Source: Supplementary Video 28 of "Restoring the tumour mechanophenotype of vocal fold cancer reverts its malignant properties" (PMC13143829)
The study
The authors compare patient-derived vocal fold cancer cell lines from an early (T1, mobile vocal fold) and an advanced (T3, immobile vocal fold) tumour with non-cancerous HaCaT keratinocytes, and examine adhesion, collective movement and responses to mechanical stimulation.

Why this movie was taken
It is one of a set filming monolayers of each cell line with control IgG or integrin-blocking antibodies (anti-α3, anti-α6, both, or anti-β1). Here, T1 cells (UT-SCC-11) are on plastic coated with collagen I and fibronectin, in medium with the β1-integrin-blocking antibody mAb13 (10 µg/ml). Single panel, greyscale transmitted light, no fluorescent marker. Incucyte S3, ×20, one image every 10 min for 24 h according to the caption; the printed clock runs from 0 h to 22 h 40 min in the usable frames. No scale bar. It is not stated whether clock zero is when antibody was added. The authors measured local velocities in such movies by particle image velocimetry.

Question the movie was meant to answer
With β1 integrin blocked, how do cells in a T1 monolayer move over about a day, in speed and in coordination with their neighbours?

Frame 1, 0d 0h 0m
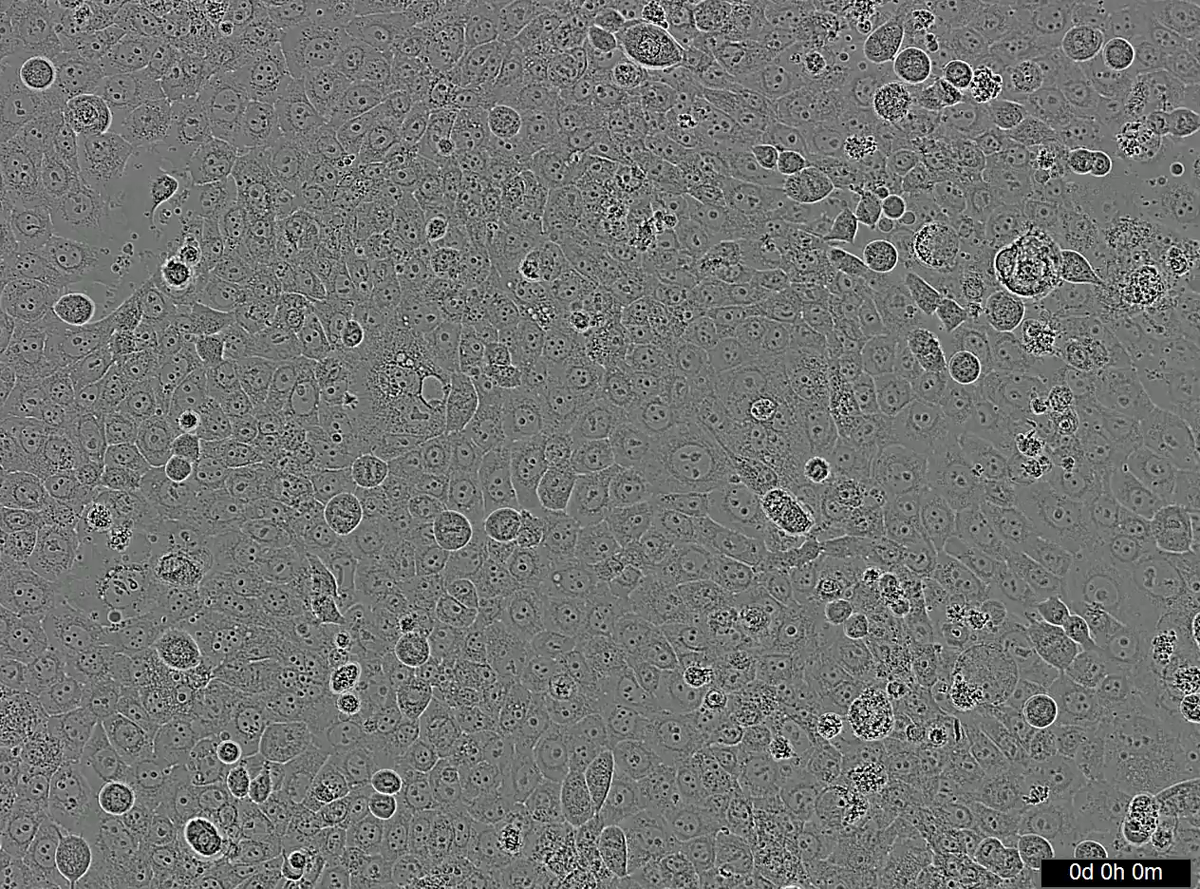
This is a sheet of T1 vocal fold carcinoma cells, whose movement depends on two kinds of adhesion. Integrins grip the matrix and let actomyosin pull against it, while cadherin-based junctions pass forces between neighbours, so that crawling can become coordinated. On this coating, β1 integrins would normally bind collagen (as α2β1) and fibronectin (as α5β1), and α3β1 would bind laminin that the cells may deposit themselves. mAb13 is known to favour the inactive β1 conformation. It leaves α6β4 and αv integrins with other β partners, if these cells carry them, as remaining anchors. The experiment asks whether weakening β1 grip slows the cells, or frees them to move and changes how far motion is shared.

At clock zero the sheet is nearly confluent: flattened polygonal cells with clear nuclei and nucleoli abut along most borders, leaving a few cell-poor gaps. Most cells are still well spread, so any block so far has not stripped the layer, though we don't know how long the antibody has been present. Cell size varies widely, as is common in carcinoma lines. Smooth, refractile round cells are probably in mitosis or poorly attached, some closely paired as if recently divided; granular, fragmented clusters are probably dying cells. One frame cannot reveal speed or coordination.

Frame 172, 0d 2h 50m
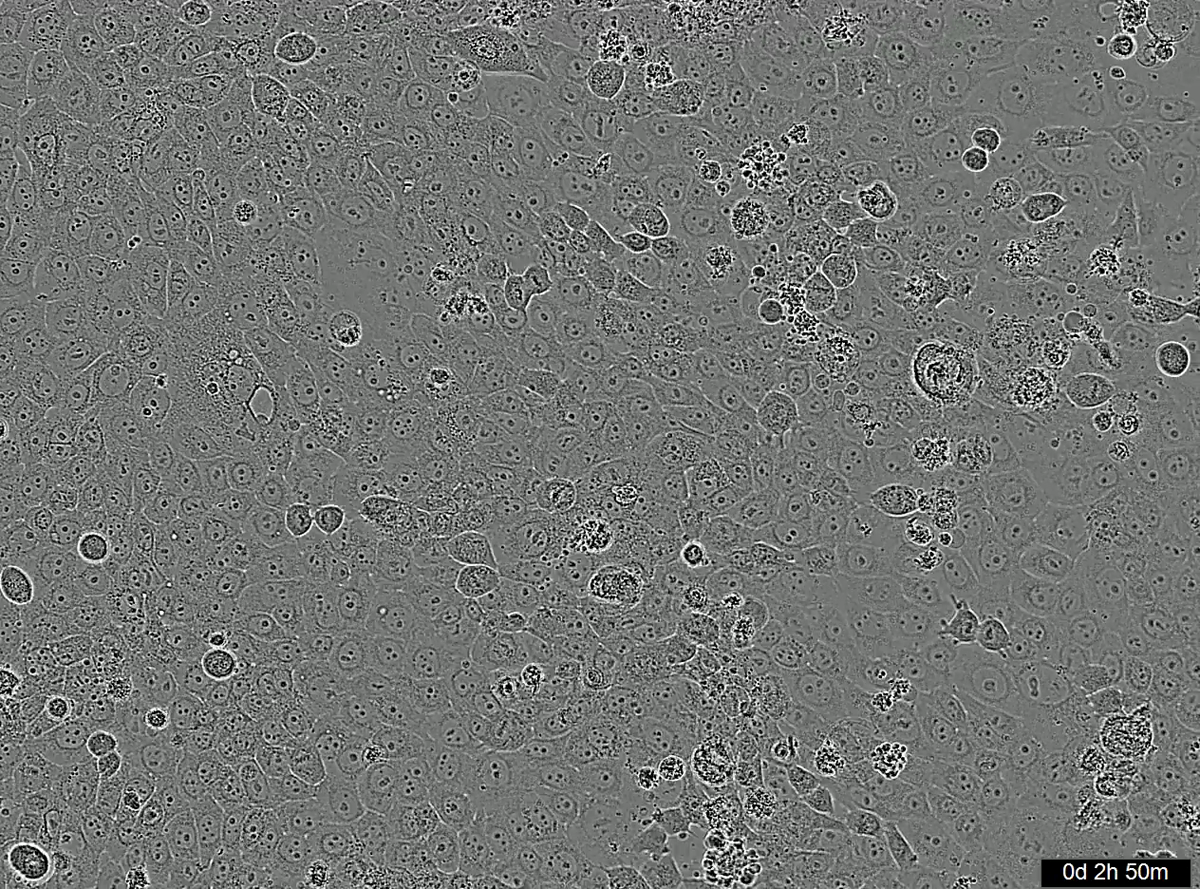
The sheet flows as a coherent body, so blocking β1 has not stopped these cells from moving or uncoupled neighbours over this interval. A large vacuolated cell travels roughly four typical cell widths at a fairly steady pace, and distant landmark cells on the same side of the field move almost in parallel. The large ring-shaped cell and the granular cluster beside it follow a more oblique path together. That difference in direction means the layer deforms as it flows, which stage drift alone would not produce, although drift could contribute to the shared component.

Cadherin junctions probably transmit pulling between cells, while the remaining integrins, or incompletely blocked β1, provide traction; the movie cannot tell which. Cell borders stay closely apposed in most places, and granular bodies are carried along with the layer. Division continues too: a smooth round cell becomes a close pair by 2 h 50 min, so some round cells are mitotic, as suspected, rather than detaching.

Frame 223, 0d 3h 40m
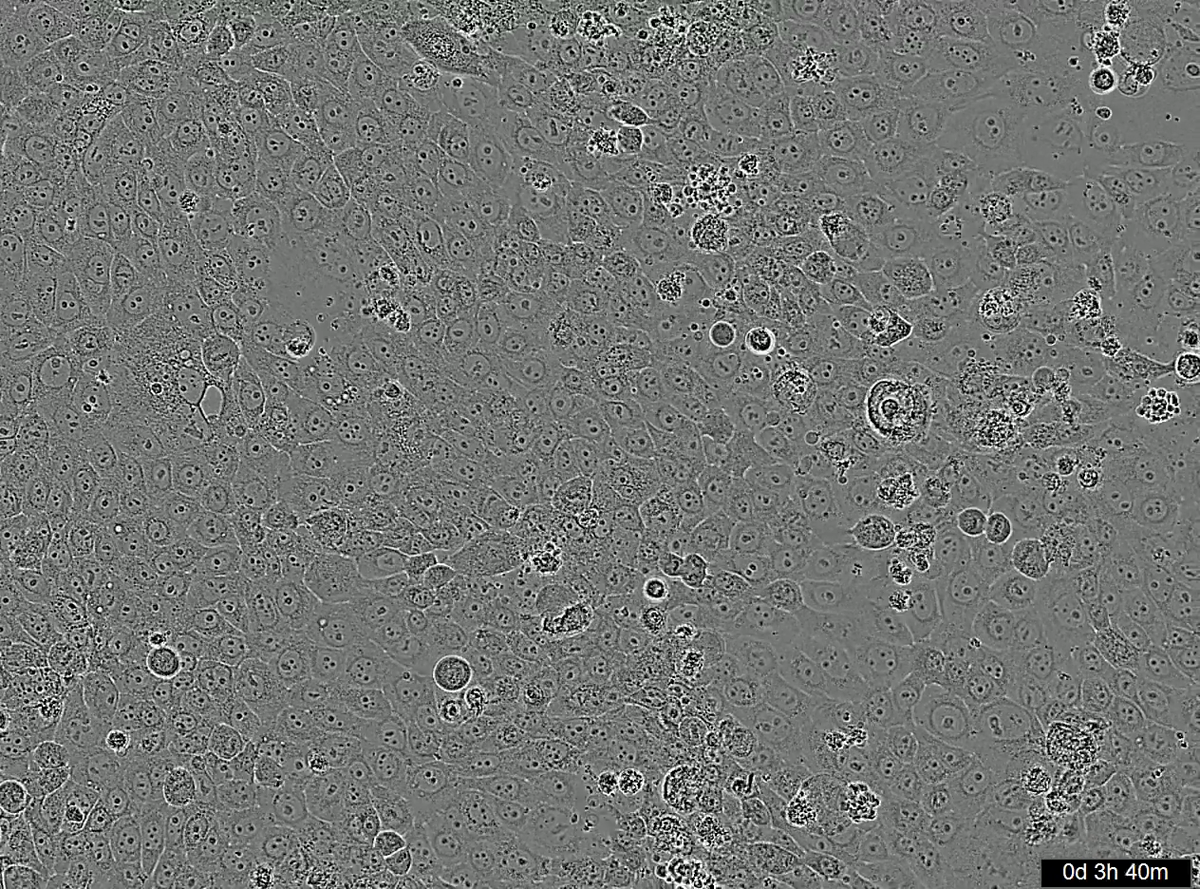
The T1 sheet keeps flowing without slowing: the vacuolated cell advances a little over one cell width in 50 minutes, close to its earlier pace. The oblique path is not peculiar to the ring-shaped cell. Clusters over a wide area around it also veer, while cells near the vacuolated cell move almost straight. Direction therefore varies between broad cell groups, as expected if neighbours stay mechanically coupled while the layer shears.

Division tests adhesion more directly, because a mitotic cell must regain its grip. Beyond the ring-shaped cell, one cell rounds up, elongates and splits into two daughters within about 30 minutes. Several earlier daughter pairs flatten back into the sheet within tens of minutes. A rounded cell nearby stays tethered by thin spikes, probably retraction fibres, until 3 h 20 min. Ten minutes later it has become two angular bodies that still hold the spikes, apparently daughters, and both are flat by 3 h 40 min. Respreading usually needs integrin adhesion, so enough grip evidently remains, through other integrins or incompletely blocked β1. A T1 sheet given control IgG moves no faster over these hours, so no slowing is evident, although one field of each is a weak comparison.

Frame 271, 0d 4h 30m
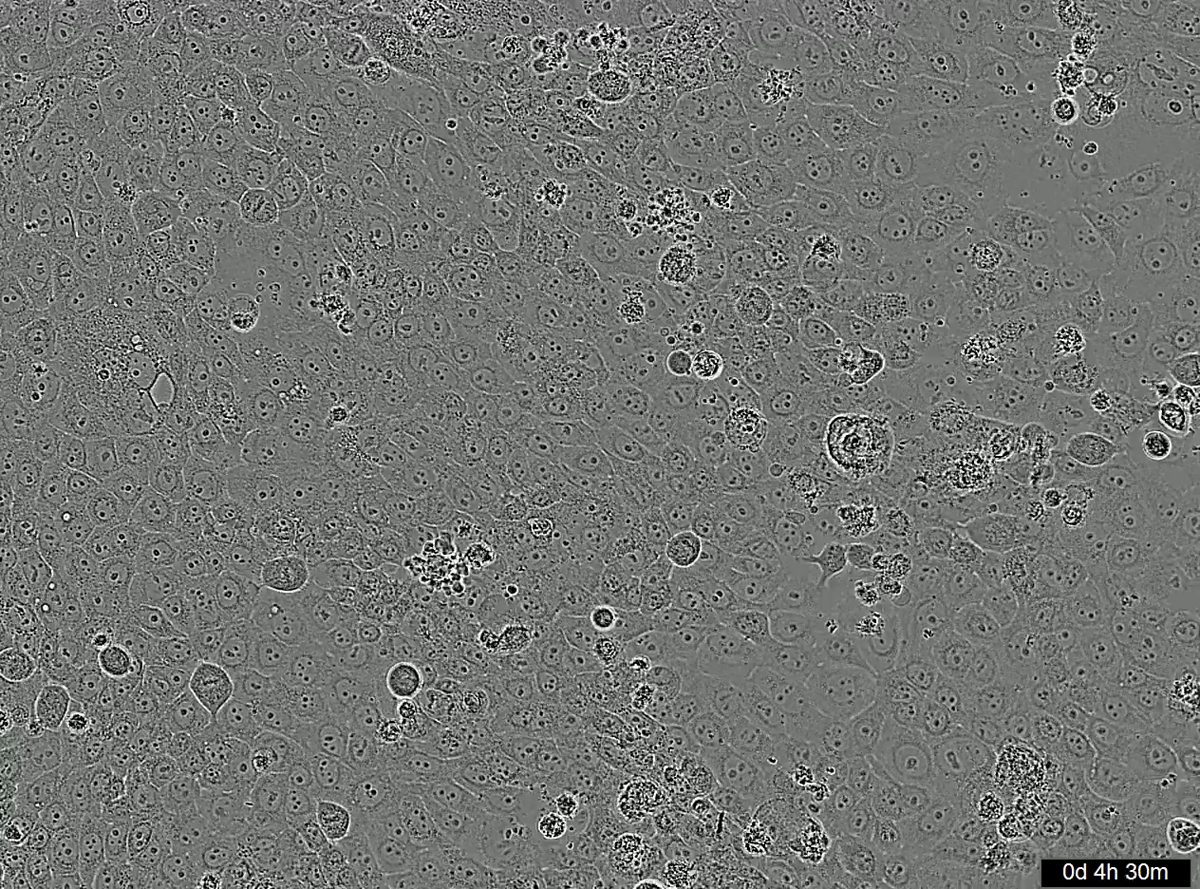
The T1 sheet keeps flowing while cells are both added and lost. The vacuolated cell again advances about one cell width in 50 minutes, so there is no sign of slowing. It now veers slightly away from the oblique course of the ring-shaped cell, so the layer still shears across the field, as coupled cells can without sharing one heading.

Near the ring-shaped cell, one cell rounds up, divides by 4 h 10 min and has flattened daughters by 4 h 30 min. Another stays round and tethered by thin spikes until about 4 h 10 min, then splits into daughters with pointed extensions. These probably respread along retained adhesions, supporting residual grip.

Mid-sheet, a dark, granular, spindly cell breaks into a cluster of blebs between 4 h 20 and 4 h 30 min. Such sudden blebbing suggests apoptosis, driven by actomyosin contraction, and supports reading the granular clusters as dying cells. Whether β1 blockade causes it cannot be judged without the IgG movie.

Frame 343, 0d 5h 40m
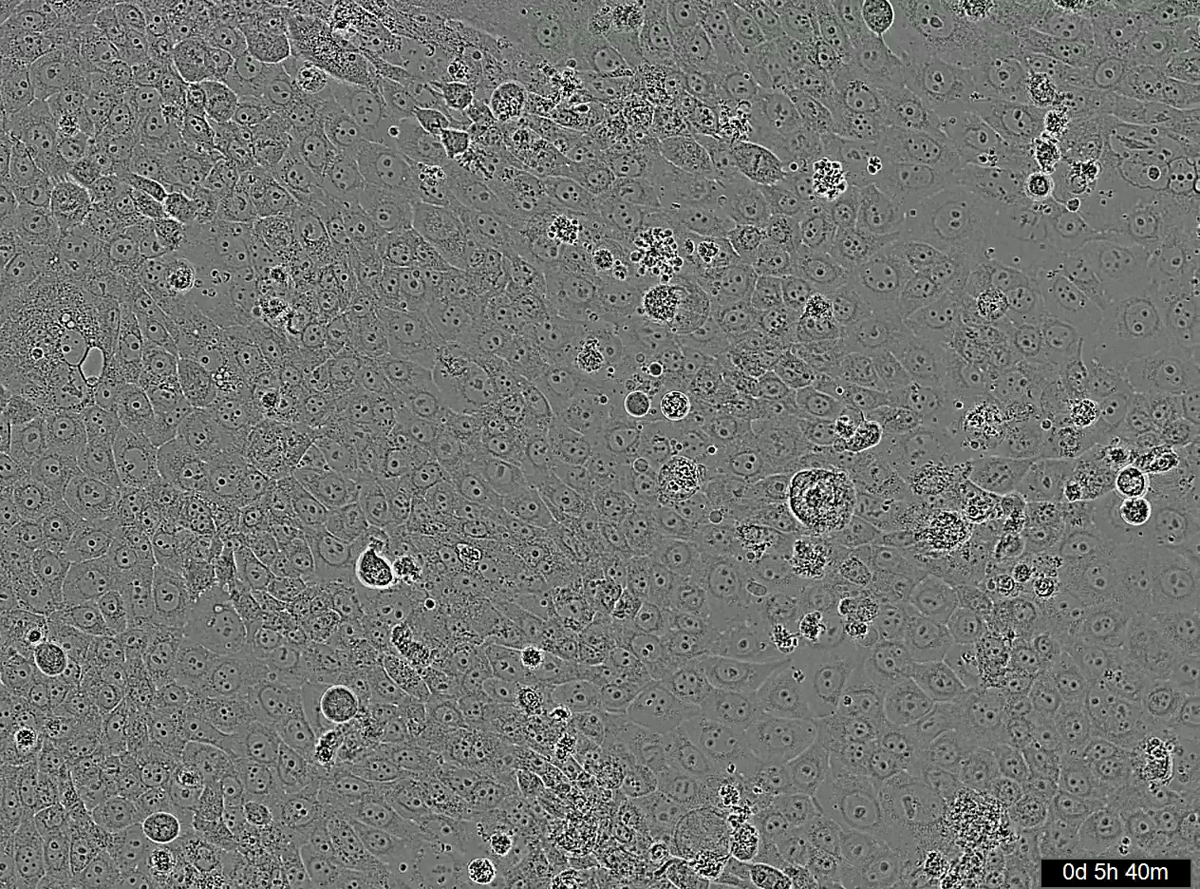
The T1 sheet keeps its pace but increasingly fans out. The vacuolated cell covers about one and a half cell widths in 70 minutes, as before, while the ring-shaped cell heads obliquely away from that course and refractile cells beyond it move almost at right angles to it. Cells in between take intermediate headings. This gradual turn suggests that forces are still shared through junctions, with coordination that is regional rather than sheet-wide.

Grip also persists: a rounded cell at mid-sheet and another above the ring-shaped cell each split by 5 h 10 min, and their daughters have flattened by 5 h 30 min. Other refractile spheres stay round throughout, so they are probably poorly attached, arrested or dying.

Death repeats its earlier sequence. A cell above the ring-shaped cell contracts to a tailed spindle, then blebs by 5 h 0 min, probably apoptosis. The earlier blebbing cluster consolidates into a compact, refractile body by 5 h 30 min, still carried with the sheet.

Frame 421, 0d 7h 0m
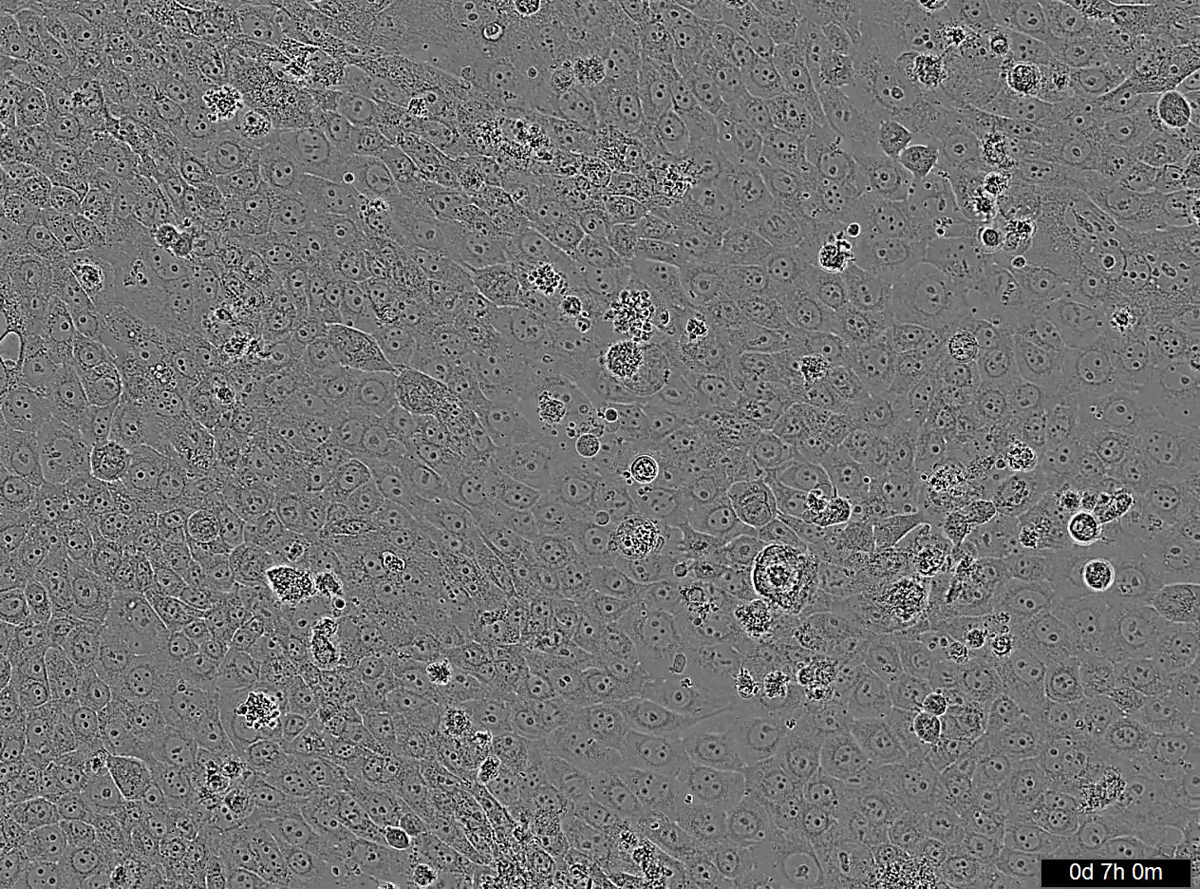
The T1 sheet still flows without visible slowing. The vacuolated cell travels roughly one and a half cell widths in 80 minutes and is now leaving the field, while the ring-shaped cell covers a similar distance on its steeper oblique course. Speed is thus shared more widely than heading, as expected if coupled cells keep turning gradually from one region to the next.

Beside the ring-shaped cell, one cell rounds by 6 h 20 min, pinches at 6 h 30 min, separates and has flattened daughters by 7 h 0 min, so respreading with residual grip continues.

Roundness alone does not mean mitosis, however. Above the ring-shaped cell, a blebbing cell draws into a smooth sphere by 6 h 20 min, then turns lumpy by 7 h 0 min, probably late apoptosis. Near the vacuolated cell's side, a long-rounded cell breaks into blebs between 6 h 40 and 7 h 0 min. It may have failed to re-anchor or stalled in mitosis; linking either to β1 blockade needs the IgG control.

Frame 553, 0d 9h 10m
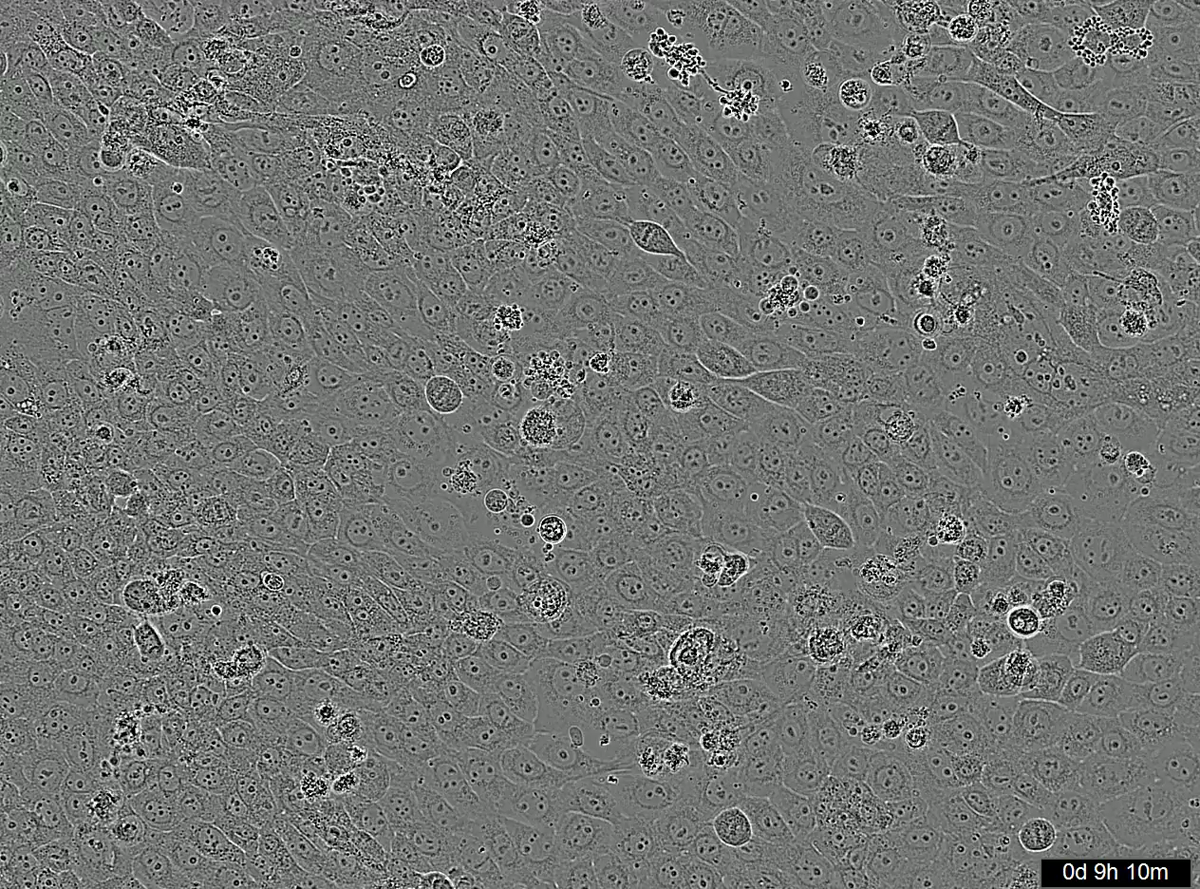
The T1 sheet keeps flowing at about its earlier pace, so this interval gives no sign of delayed arrest. The ring-shaped cell travels about two and a half cell widths in 130 minutes. Cells on the side where the vacuolated cell left move slightly farther and straighter, while those on the opposite side turn more steeply. This stable fan again suggests that coupled neighbours share force locally.

Death now has a clearer lead-up. Near the sheet's upper edge, a tapered cell becomes two-lobed by 8 h 0 min, then both lobes erupt into blebs within the next 10 minutes. It may be a failed division or an apoptotic cell pulled apart by contraction. Elsewhere, a long-rounded sphere beyond the ring-shaped cell loses its smooth outline by 8 h 40 min and is a spread, granular heap by 9 h 10 min.

Nearby, a cell rounds and apparently splits by 8 h 20 min, but its products are still small and compact at 9 h 10 min. A neighbour that divides by 8 h 40 min has nearly flat daughters 20 minutes later, so the slow respreading belongs to that pair rather than to the whole area, perhaps from weaker grip or early death.

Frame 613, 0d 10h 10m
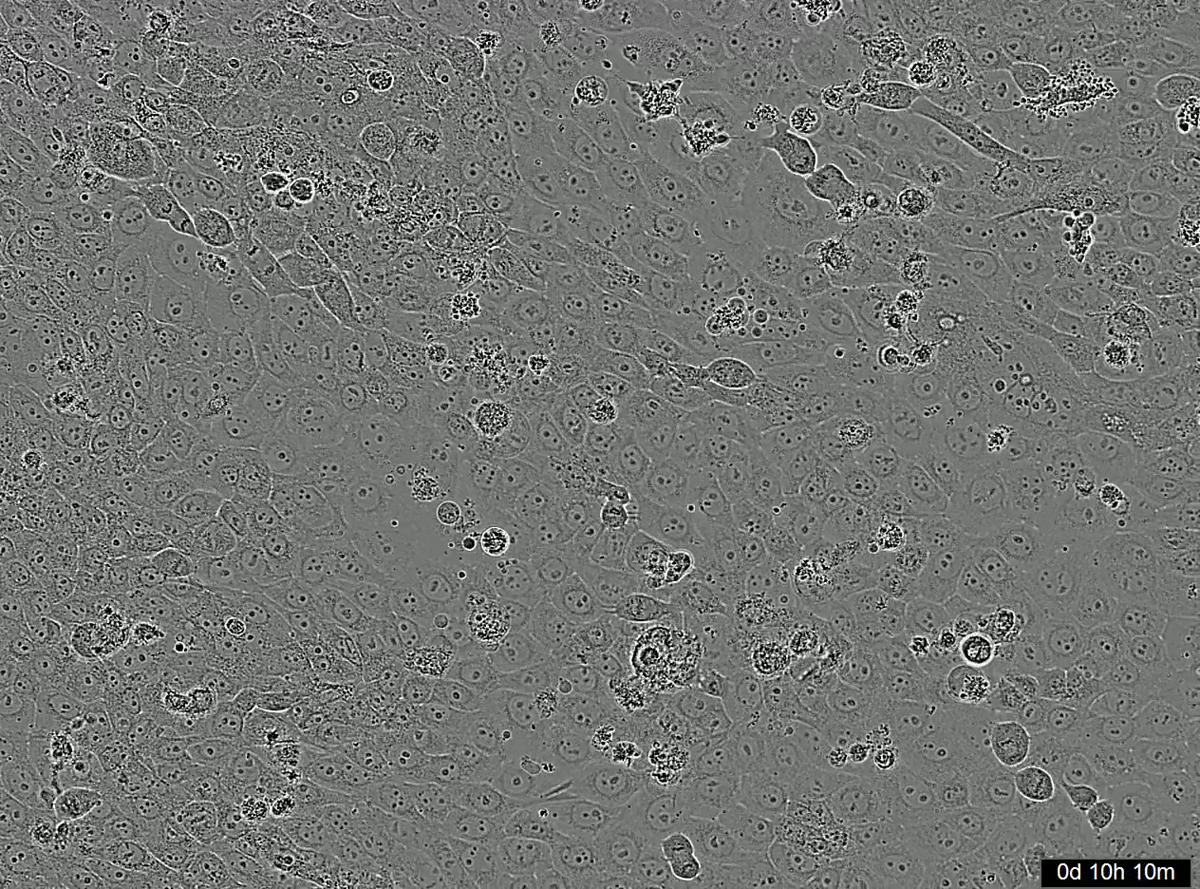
The T1 sheet passes through a cluster of divisions while still flowing. A spindle-shaped mid-sheet cell, another nearer the ring-shaped cell and a round one have all split by 9 h 30 min, and their daughters soon flatten. Adhesion therefore still supports rapid respreading despite the antibody. Near the upper edge, a large cell stays elongated through mitosis: an oblique bar, probably its metaphase chromosomes, is clear by 10 h 0 min, and two daughters lie along its long axis at 10 h 10 min. Incomplete rounding suggests that retained matrix grip or neighbour tension still stretches it. Spindle shape alone is thus not a sign of death here.

Motion remains regional. Refractile cells flanking the ring-shaped cell travel a little over one cell width, while it covers slightly less and runs straighter than before. Upper cells drift toward the mid-sheet as some mid-sheet cells veer slightly toward them, so the fan is no longer simple. Local convergence may reflect crowding, division or uneven traction; this movie cannot separate these.

